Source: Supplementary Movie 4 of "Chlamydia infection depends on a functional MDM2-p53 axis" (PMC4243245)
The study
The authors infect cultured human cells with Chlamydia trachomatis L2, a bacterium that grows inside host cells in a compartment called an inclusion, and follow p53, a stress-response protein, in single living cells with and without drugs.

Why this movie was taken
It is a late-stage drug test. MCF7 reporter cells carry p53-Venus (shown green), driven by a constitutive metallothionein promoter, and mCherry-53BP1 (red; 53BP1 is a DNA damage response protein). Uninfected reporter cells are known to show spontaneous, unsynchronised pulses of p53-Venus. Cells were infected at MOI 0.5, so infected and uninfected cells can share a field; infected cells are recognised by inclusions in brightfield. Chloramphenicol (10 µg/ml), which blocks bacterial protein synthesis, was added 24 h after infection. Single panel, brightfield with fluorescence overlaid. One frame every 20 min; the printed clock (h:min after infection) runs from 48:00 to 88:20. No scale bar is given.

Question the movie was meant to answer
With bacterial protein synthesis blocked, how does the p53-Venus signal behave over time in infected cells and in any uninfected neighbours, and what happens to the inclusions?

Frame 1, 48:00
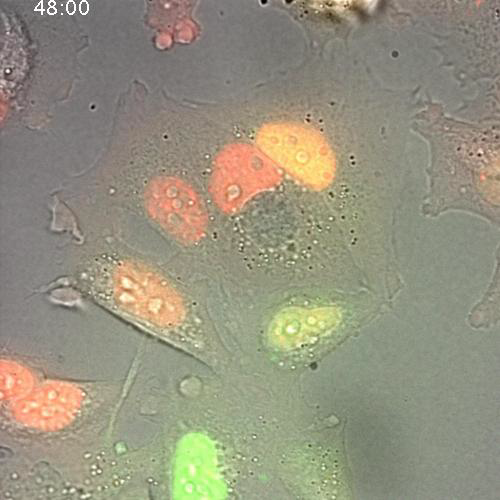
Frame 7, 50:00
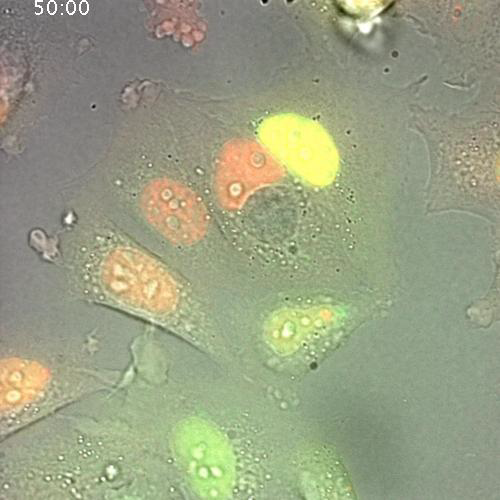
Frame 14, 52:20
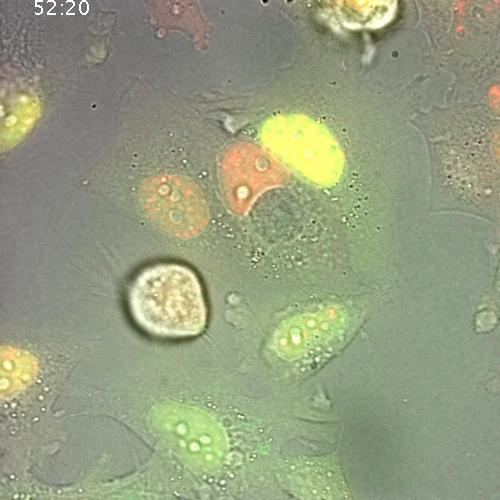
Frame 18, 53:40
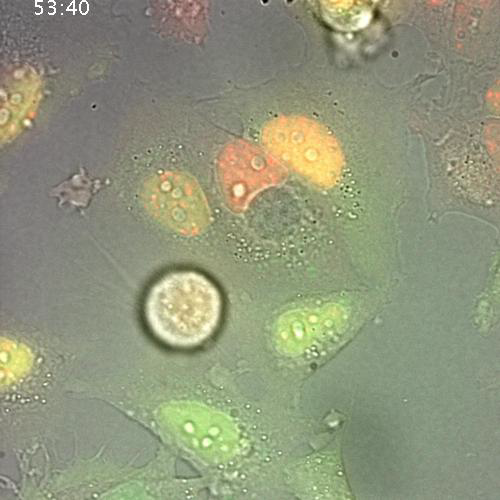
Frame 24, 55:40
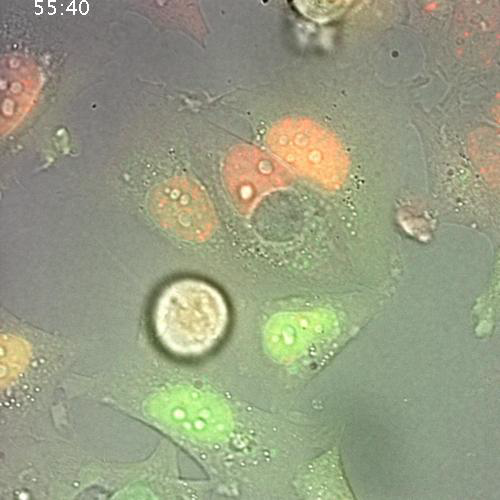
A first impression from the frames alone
Most cells share a first p53 rise and fall at the start of the movie, and the infected nucleus may take part weakly. Seen: between 48:00 and about 52:20 the touching nucleus, the paired nucleus and the lower left-edge nucleus shift toward Venus. The upper left-edge nucleus is also Venus-rich once it is in view. All have shifted back by about 54:40-57:00. The infected nucleus makes a faint shift up and down in the same window. Later pulses in these cells are staggered. The earlier notes stressed asynchrony, so this grouping was missed. Inference: a common trigger such as medium change, handling or first light exposure may have partly synchronised the cells. If so, the faint infected response could be a strongly damped p53 pulse rather than only glow from the neighbour. Early mCherry bleaching could shift the overlay toward Venus, but it would not reverse. The bottom nucleus loses Venus in the same hours, which argues against a global gain change. The cell number is small.

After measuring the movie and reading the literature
Early p53 pulses overlap; infected nucleus may flicker
In the first hours of this movie four of six measured nuclei without a visible inclusion brighten and dim in the p53 reporter at staggered times, no more together than chance would allow, while the one infected nucleus shows a far smaller rise and fall that glow from its bright neighbour explains only in part.

Two decisive tests cannot be run: raw, unclipped Venus from infected cells far from bright neighbours, and a sham or delayed start. What follows rests on compressed overlays and, for the infected case, one cell.

The first reader saw several nuclei turn towards p53-Venus and back at the start and suspected a common trigger, with the infected nucleus joining weakly.

The rises and falls are real in four of six measured nuclei without a visible inclusion. The touching nucleus climbs from 80 to a clipped plateau near 128 by 49:00 and drops to 62; the paired one peaks near 60, the lower-left at 100, the upper-left at 83, between 52:40 and 54:20. Some of the first-frame shift is an artefact: blank background gains about 7 units.

"Shared" is not supported. Two of six do not join; they peak at 58 and 59.3 h. Pairwise correlation among five tracked nuclei is about zero, as later. With pulses every 6-10 h, four of six random peaks would fall this close 69-100% of the time. Against this, three of five tracked nuclei rise in the first 4 h, more than later (60% against 14%). Other movies give 2 of 5, 2 of 10 and 0 of 7 nuclei rising at once, p = 0.09, 0.22 and 1.0. Some were already raised at frame 1, so recorded light is an unlikely trigger.

The infected nucleus (one cell) brightens and dims slightly: 40, 52, 35 at its far end. The change stops at the nuclear edge, stepping from about 3 to about 13, while equally distant places change by 2 or less. It rises while mCherry falls, so red crosstalk is unlikely. When the neighbour pulses again, the infected nucleus follows 2.7 h later, which simple glow would not do. But in the first pulse it follows the neighbour without delay (r 0.89), its size scales roughly with the neighbour in both pulses, and glow explains about three quarters of the variance. Only 2 of 10 infected nuclei in other movies meet a fixed early-bump criterion, one of them often later too. I put a true nuclear Venus change at about half. That it reflects p53 turnover is inferred.

The paper calls pulses asynchronous and infected cells in this movie pulse-free. Fig. 1c shows unremarked early maxima, and Fig. 2c counts 1-2 pulses in about a quarter of infected, chloramphenicol-treated cells. Figs 3, 4 and Supplementary Fig. 2 hold no traces. The grouping is therefore most likely ordinary overlap, and the faint infected signal at most a weak example of something already counted.

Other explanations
1. Infected change is glow, chroma-compression or overlay error from T: about 40%. For: zero-lag tracking in the first pulse. A Movie 3 infected nucleus beside a pulsing one goes 0 to 4 to 0 with neighbour 50-62; scaled to T that is about 8-10 units, the size seen here. Against: the edge step, the lag in the second pulse, and no steady bump in that Movie 3 nucleus when the neighbour reached 30-43 again, though mostly from farther away (5 in one frame).

2. mCherry crosstalk: under 10%. Excess is 12 at R=119 and 10 at R=32, and rises while R falls.

3. Common trigger at or before the start (handling, warming, focusing): about 25% for some contribution. For: early risers in Movies 1, 3 and 4 and none in Movie 5, run on a different microscope but with nearly all tracked cells infected. Against: most nuclei in Movies 1 and 3 do not respond, and p = 0.09 and 0.22. Chloramphenicol went in 24 h before this movie, so its addition is not an immediate trigger. Not testable here: delayed start or sham medium change.

4. First recorded light exposure: about 5%. T, and two Movie 1 nuclei (24 and 14 against troughs of 7 and 1), were already raised at frame 1.

5. Global gain change: real at frames 1-2 only; excluded for the later rise and fall.

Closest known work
Nearest: PMC4243245 (source, opened). Same cells and movie; reports asynchronous pulses, lack of pulses in infected cells, and a minority of infected cells with 1-2 pulses. What is left as new: at most one faint, nucleus-bounded change in one infected cell after 48 h.

PMC3218058 (opened, passages): model of spontaneous, asynchronous basal pulses, synchronous after damage. Same: unsynchronised pulses expected. Differs: simulation, no infection.

PMC11965341 (opened, passages): MCF-7 p53-mVenus pulses synchronised by repeated neocarzinostatin. Same: a common stimulus can align cells. Differs: deliberate DNA damage.

PMC3906995 (opened, passages): MCF7 p53/53BP1 reporters; notes spontaneous pulses in proliferating cells. Differs: no infection or start effect.

PMC8718804 (abstract only, not opened): low blue light affects PC3 motility; a lead, not a test.

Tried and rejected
Synchrony tests: no excess over chance. Start-versus-later rise rate: a first comparison looked enriched (main 60% against 14%, Movie 1 40% against 6.6%, Movie 3 20% against 5.3%) but weakened with earlier comparison windows (p 0.09, 0.22). mCherry crosstalk and later global gain change: rejected. Pure-glow account: neither proven nor excluded; edge step and second-pulse lag oppose it, first-pulse zero-lag tracking supports it. Repeat in Movie 3: the faint bump failed my fixed criterion, so my earlier use of it as a repeat is withdrawn. Five searches for imaging-start, light or medium-triggered p53 pulses gave no direct match in titles and abstracts. Tests needed but not possible: raw unclipped channels, infected cells without bright neighbours at 48 h, sham medium change.

